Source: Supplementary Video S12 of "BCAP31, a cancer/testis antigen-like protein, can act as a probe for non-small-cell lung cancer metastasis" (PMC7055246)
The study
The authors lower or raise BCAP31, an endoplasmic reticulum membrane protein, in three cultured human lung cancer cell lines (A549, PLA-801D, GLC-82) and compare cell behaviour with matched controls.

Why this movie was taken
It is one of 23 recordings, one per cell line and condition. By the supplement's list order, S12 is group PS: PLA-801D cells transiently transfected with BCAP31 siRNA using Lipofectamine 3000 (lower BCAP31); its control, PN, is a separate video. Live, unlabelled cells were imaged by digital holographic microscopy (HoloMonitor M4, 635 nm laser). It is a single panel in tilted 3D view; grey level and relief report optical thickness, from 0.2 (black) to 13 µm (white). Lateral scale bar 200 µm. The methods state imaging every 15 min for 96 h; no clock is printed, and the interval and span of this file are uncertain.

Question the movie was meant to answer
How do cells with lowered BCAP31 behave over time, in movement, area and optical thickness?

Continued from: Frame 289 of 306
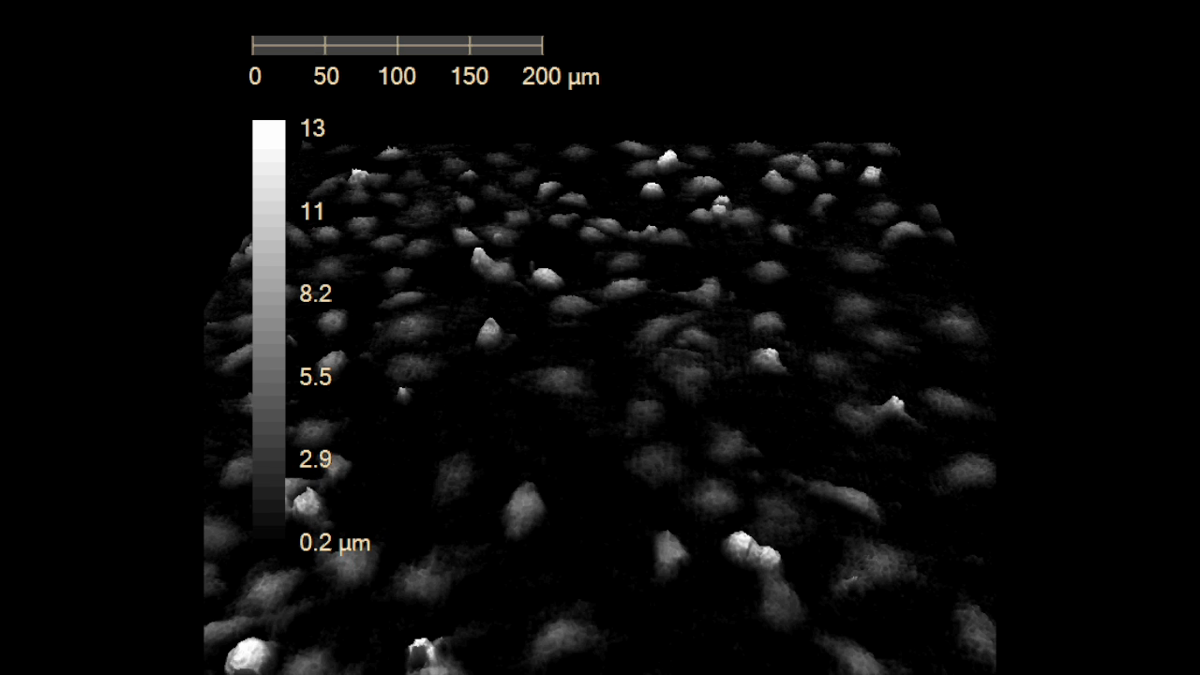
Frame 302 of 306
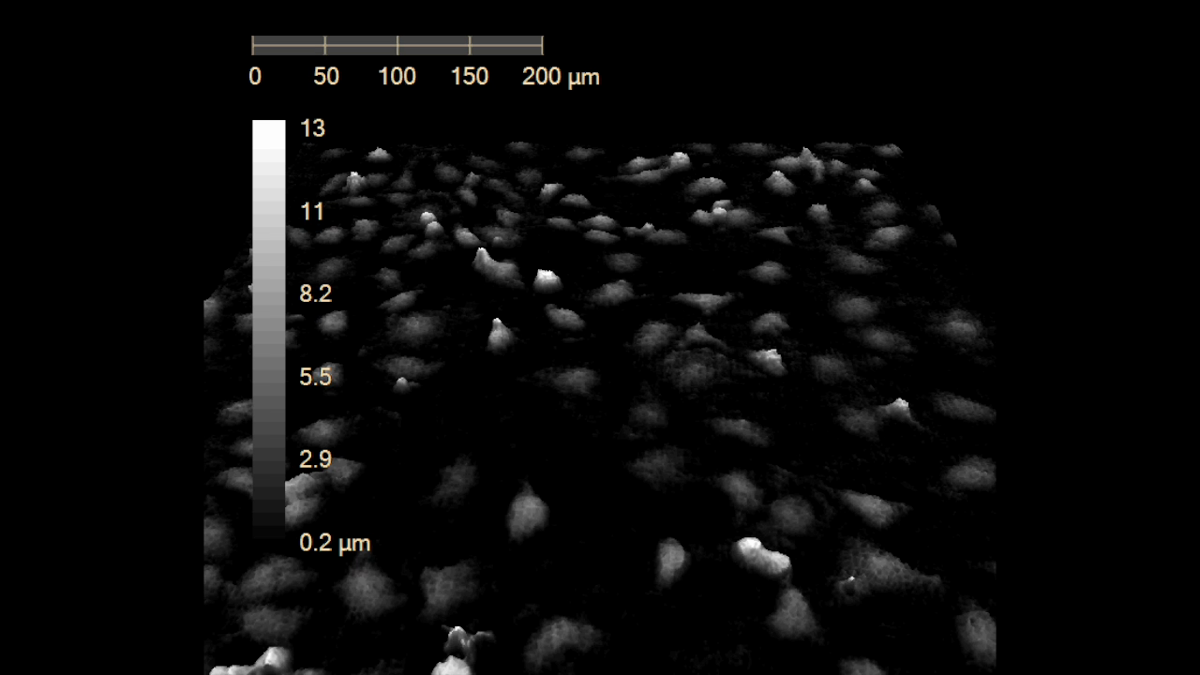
Cells are still entering mitosis near the end of the recording. At the back left, a low cell is replaced by a compact, bright dome, holds that form briefly, then gives way to two small touching bodies, as expected of rounding followed by actomyosin furrowing. The bright sphere at the near left edge stays round, then abruptly becomes an elongated, lumpy mass; division is likely, but the view cuts it off.

The thick pair on the right stays together and its cleft becomes harder to see, though a shallow waist remains. Furrow regression could do this, but the second division in this dish also hid its waist and later gave two separate cells, so daughters pressed together are more likely. The cell touching the pair draws into a triangle and loses most of that contact. A tall body at the left lowers into a longer, lumpy one, probably respreading, and the slender arc on the right shortens and broadens, so its polarised shape did not last.

Of the two compacted cells left of centre, the peaked one has shown itself to be a crawling cell; for the other, still whole, retraction or mitosis stays open. Nothing in this dish alone shows an effect of BCAP31 loss.

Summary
PLA-801D cells on the dish set their shape by balancing actin-driven spreading and integrin adhesion against myosin contraction, so area and height usually change in opposite directions. The file holds 51 separate images, each shown for six frames. At the stated 15 min that is about 12.5 h, and the biology agrees: most clearly followed cells stay round for two images before splitting, near the 34 min from metaphase to anaphase reported in other dividing human cells (PMC2289843), whereas 96 h over 51 images would mean hours. Early on (1–37) flat and domed cells remodel, then some polarise and crawl. One crawling cell rounds and splits by 67, thickening from about 7 to 12 µm as its area falls about 40%, and its daughters respread by 85. The spindle-shaped cell retracts its tail by 97 and later broadens again. Clear or probable divisions follow through 302, well supported at 109–217, 151–163, 187–217, 217–229, 253–271 and 277–289. An arched cell at 241 releases both arms by 253. At 277 two rounded groups vanish from their places, probably detached. Counted cells rise by roughly a quarter and total optical thickness by about a third, from division, growth, immigration or a mixture.

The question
Partly. Movement is mixed: some cells crawl and release tails (37, 97), and the long-static peaked cell travels about two cell diameters between 187 and 253, while others hold their place. Area and optical thickness of single cells cycle rather than trending clearly: thickness rises in mitosis and retraction, and falls on respreading (67–85, 163, 205). Cells remain able to attach, crawl and divide to the end (302). The matched control PN (video S11, also 51 images) looks much the same: its cells crawl, a cell rounds for two images and splits at 61, and total thickness also rises by about a third. Counted cells rise less there, by about a tenth, but one tilted field each, with drift and edge traffic, cannot support a difference. So no loss of movement or division is evident by eye. Elsewhere, lowering BAP31 weakened migration and growth of A549 lung cancer cells, the growth effect being largest at 96 h (PMC8960194), beyond what these hours may show. Tracking several fields against PN, with protein blots, would be needed.

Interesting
First, rounded cells seem weakly held. At 277 a bright dome vanished and a thick cell of similar peak and summed thickness appeared about three and a half diameters away, then cleaved by 289. Mitotic de-adhesion is likely; that it was the same cell is fairly likely. Image integrins and chromatin under controlled flow, with PN alongside.

Second, daughters can stay joined for a long time. A pair with a waist at 109 became one elongated mass by 133, two joined lobes by 163, a strand by 205 and two separate cells by 217, about 18 images or 4.5 h at 15 min. A PN pair did the same, splitting at 61 and parting near 193. So a fading cleft is no evidence of failed cytokinesis here, nor specific to the knockdown; the pair whose cleft faded by 302 stays open. Traction from crawling daughters may break the bridge, as in fibroblasts (PMC5823655). Label nuclei, membrane and midbodies, then time abscission in PS and PN.

Third, a small dense body near the peaked cell's early position persists from 169 to 302 without respreading, and a spiked body stays beside a flat cell on the right from 97 to 302. Dead remnants, poorly attached cells or, for the spikes, phase errors are possible; confidence is low. Annexin V, caspase-8 and viability dyes would help, with a mock-transfected control for lipid toxicity.

